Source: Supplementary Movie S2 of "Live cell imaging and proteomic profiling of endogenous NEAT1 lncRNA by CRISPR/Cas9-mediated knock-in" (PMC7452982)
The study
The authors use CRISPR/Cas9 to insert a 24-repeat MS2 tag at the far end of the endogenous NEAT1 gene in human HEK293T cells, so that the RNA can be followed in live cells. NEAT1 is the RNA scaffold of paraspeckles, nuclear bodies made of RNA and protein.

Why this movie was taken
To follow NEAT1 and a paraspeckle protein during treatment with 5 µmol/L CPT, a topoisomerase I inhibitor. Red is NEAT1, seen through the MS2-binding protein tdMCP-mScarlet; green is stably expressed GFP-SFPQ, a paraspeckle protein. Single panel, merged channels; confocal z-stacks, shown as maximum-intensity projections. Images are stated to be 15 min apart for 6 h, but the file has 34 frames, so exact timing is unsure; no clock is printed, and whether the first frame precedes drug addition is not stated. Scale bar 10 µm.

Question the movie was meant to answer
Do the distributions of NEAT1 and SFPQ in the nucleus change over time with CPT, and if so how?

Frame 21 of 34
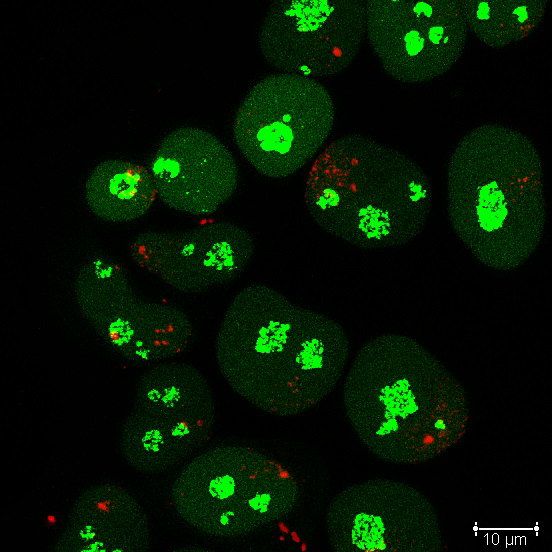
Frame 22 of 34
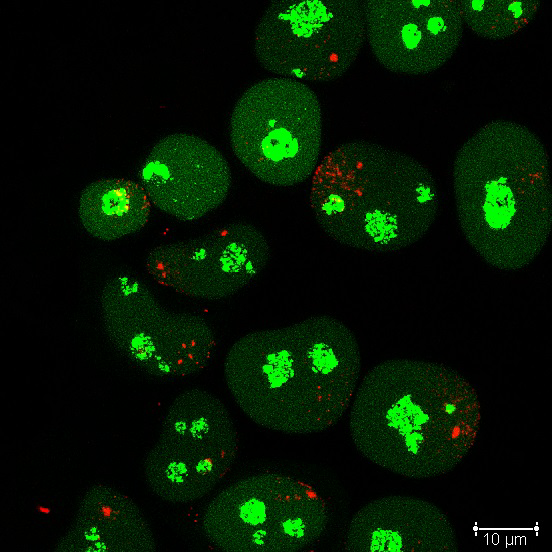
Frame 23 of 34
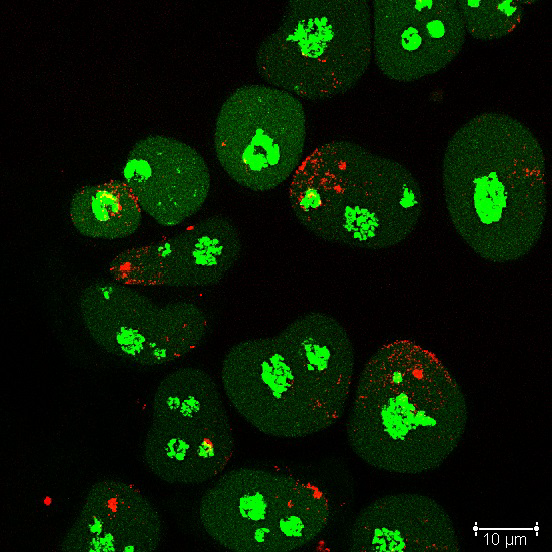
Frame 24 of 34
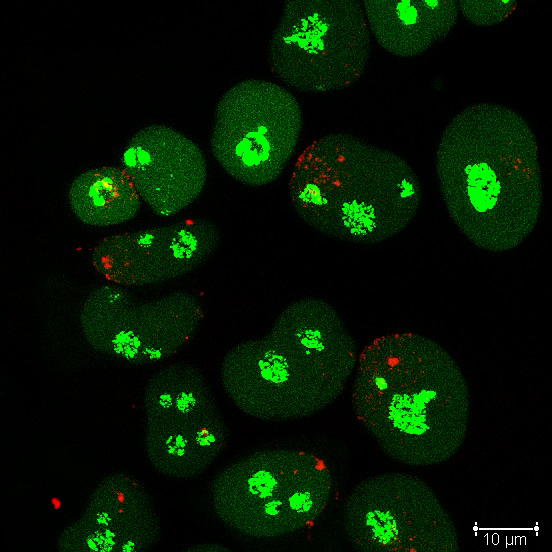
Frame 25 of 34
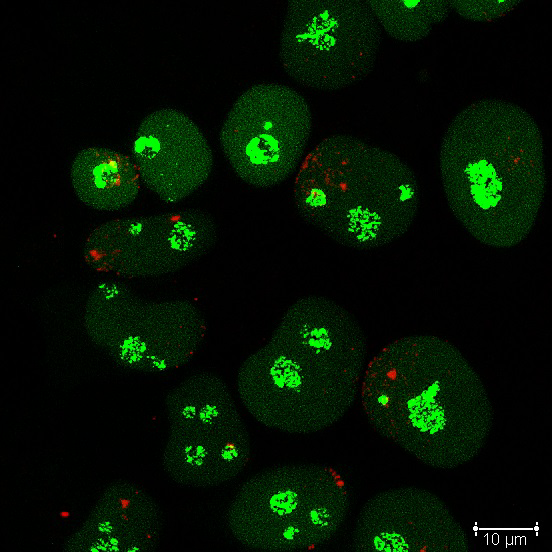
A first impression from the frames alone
A dispersed NEAT1 cloud turns with its nucleus, a natural test of tethering. From about frame 22 this nucleus turns through a large angle after a long stable period. The NEAT1 grains, including those along the rim, keep their place relative to the dense spot and small SFPQ body: lower right at frame 21, top at frame 23, left from frames 24 to 28. Cytoplasmic aggregates would not be expected to follow this turn. The grains are therefore probably inside the nucleus or attached to its surface, even though they look dispersed. This narrows the unresolved origin of the rim grains and suggests that NEAT1 stays anchored, perhaps to chromatin or lamina, after losing SFPQ. Seen: the joint displacement. Inference: attachment.

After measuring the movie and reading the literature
A drug-dispersed RNA cap turns with its nucleus
When one drug-treated nucleus turned by about 250 degrees, its one-sided cloud of NEAT1 RNA grains turned with it, which fits grains held in or on the nucleus but does not show that they are tethered to chromatin or to the nuclear edge.

The tests that would settle anchoring cannot be run on this file: there is no envelope or cytoplasm marker, only projections, and frames about 10-15 minutes apart. What follows supports joint turning, not a tether.

Camptothecin drives SFPQ onto nucleoli, and NEAT1 breaks into grains. In the featured nucleus these form a one-sided cap. Using only the green SFPQ bodies, that nucleus turns about 255 degrees from frame 20 to 27, then slips back 21. The red cap follows in 8 of 8 steps, each within 8 degrees. Measured separately, the dense NEAT1 spot turns 277 degrees, the grain cloud 265 and the rim grains 253. After derotation the cap stays on one side.

Across this movie, 45 of 48 frame pairs with turns of at least 12 degrees have red and green moving the same way, and 38 agree within 10 degrees; ten do not. Without the featured nucleus the counts are 36 and 29 of 39. One neighbour is a clear second case, 5 of 5 pairs. The untreated movie is inconclusive: only 3 of 8 pairs agree within 10 degrees. The recovery movie was not measured.

Two results cut against a strictly fixed arrangement. Grain patterns beat all scrambled versions in only 3 of 8 turning steps, though this test is weak. The dense spot and small SFPQ body move from about 2.6 to 5.2 micrometres apart, unless tilt explains it.

That the grains belong to the nucleus is the likelier reading, and the paper already says NEAT1 disperses into the nucleoplasm. But up to 13% of red objects lie outside the GFP outline in late frames, and in Caco-2 cells the cytoplasm circulates with the rotating nucleus. Perinuclear rim grains are therefore not excluded.

Anchoring does not follow. Anything inside a nucleus is carried round as it turns (inference from viscosity). What speaks to mobility is that 0-2% of above-threshold red lies in the far half at frames 21-28. Slow spread from a dense spot, with decay, would look the same as a tether; neither cause was tested.

Figure 5B shows this nucleus before and after the turn without comment. The images of Figs S3C and S4 were not viewed. The nearest opened paper measures nuclear rotation by nucleoli; what is new is only that a dispersed NEAT1 cap keeps its direction in two turning nuclei.

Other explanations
(a) Grains tethered to chromatin or lamina after losing SFPQ. For: one-sided cap retained; rim grains follow (253 vs 255 deg). Against or missing: grain positions beat the nulls in only 3 of 8 turning steps; spot-to-body distance nearly doubles; cap 80% half-width goes from 11 deg at frame 20 to 27-40 deg at most later frames, but 11 at frame 26 (threshold and brightness dependent). No direct test. About 15%.
(b) Rim grains are perinuclear cytoplasmic and nucleus and cytoplasm turn together. For: in Caco-2 cells cytoplasm and dorsal-surface beads move round with the nucleus (PMC12387757), so the reader's premise that cytoplasm would not follow fails as a general rule; no envelope marker here. Against: the cap is continuous with the intranuclear cloud and most objects lie inside the GFP outline. About 12% for most rim grains.
(c) Drift, spliced or repeated frames. Against: no repeated frames; neighbours turn by different angles. Under 2%.
(d) Brightening makes the rim. It affects the grain count at frame 23, not the turn.

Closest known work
Nearest opened: PMC12387757: isolated Caco-2 nuclei rotate about 50 deg per hour, measured from the line joining two nucleoli, with cytoplasm circulating the same way. Same kind of turn and landmark method; no nuclear RNA. PMC7452982 (opened): same movie, NEAT1 dispersal; no rotation measured. What is left as new: only the measurement that a drug-dispersed NEAT1 cap keeps its direction in a turning nucleus. PMC6237597 (abstract only): nuclear rotation in Caco-2 monolayers. PMC3262012 (abstract only): mobility of Polycomb bodies. PMC8613291 (abstract only): chromatin network slows nucleolar coalescence. PMC7712271 (opened): NEAT1 review; passages returned were references only. No paper found testing NEAT1 by nuclear rotation; the search covered openly licensed abstracts.

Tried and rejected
Single-grain matching with mirrored and turned-cap nulls: above all nulls in 3 of 8 turning steps, and low power. An earlier fine-correlation test at the exact green pose was near zero even in still frames, so it could not be used. Outline-only registration fails at 23-24 (-159 deg for a near-symmetric nucleus), which also weakens the outline-only S1 test. Rim enrichment by distance from the edge was uninformative without a matched cap area. Frames 29-34 not used: red falls to 109-581 pixels over the field and landmarks fade. Ten searches gave no NEAT1 rotation result.

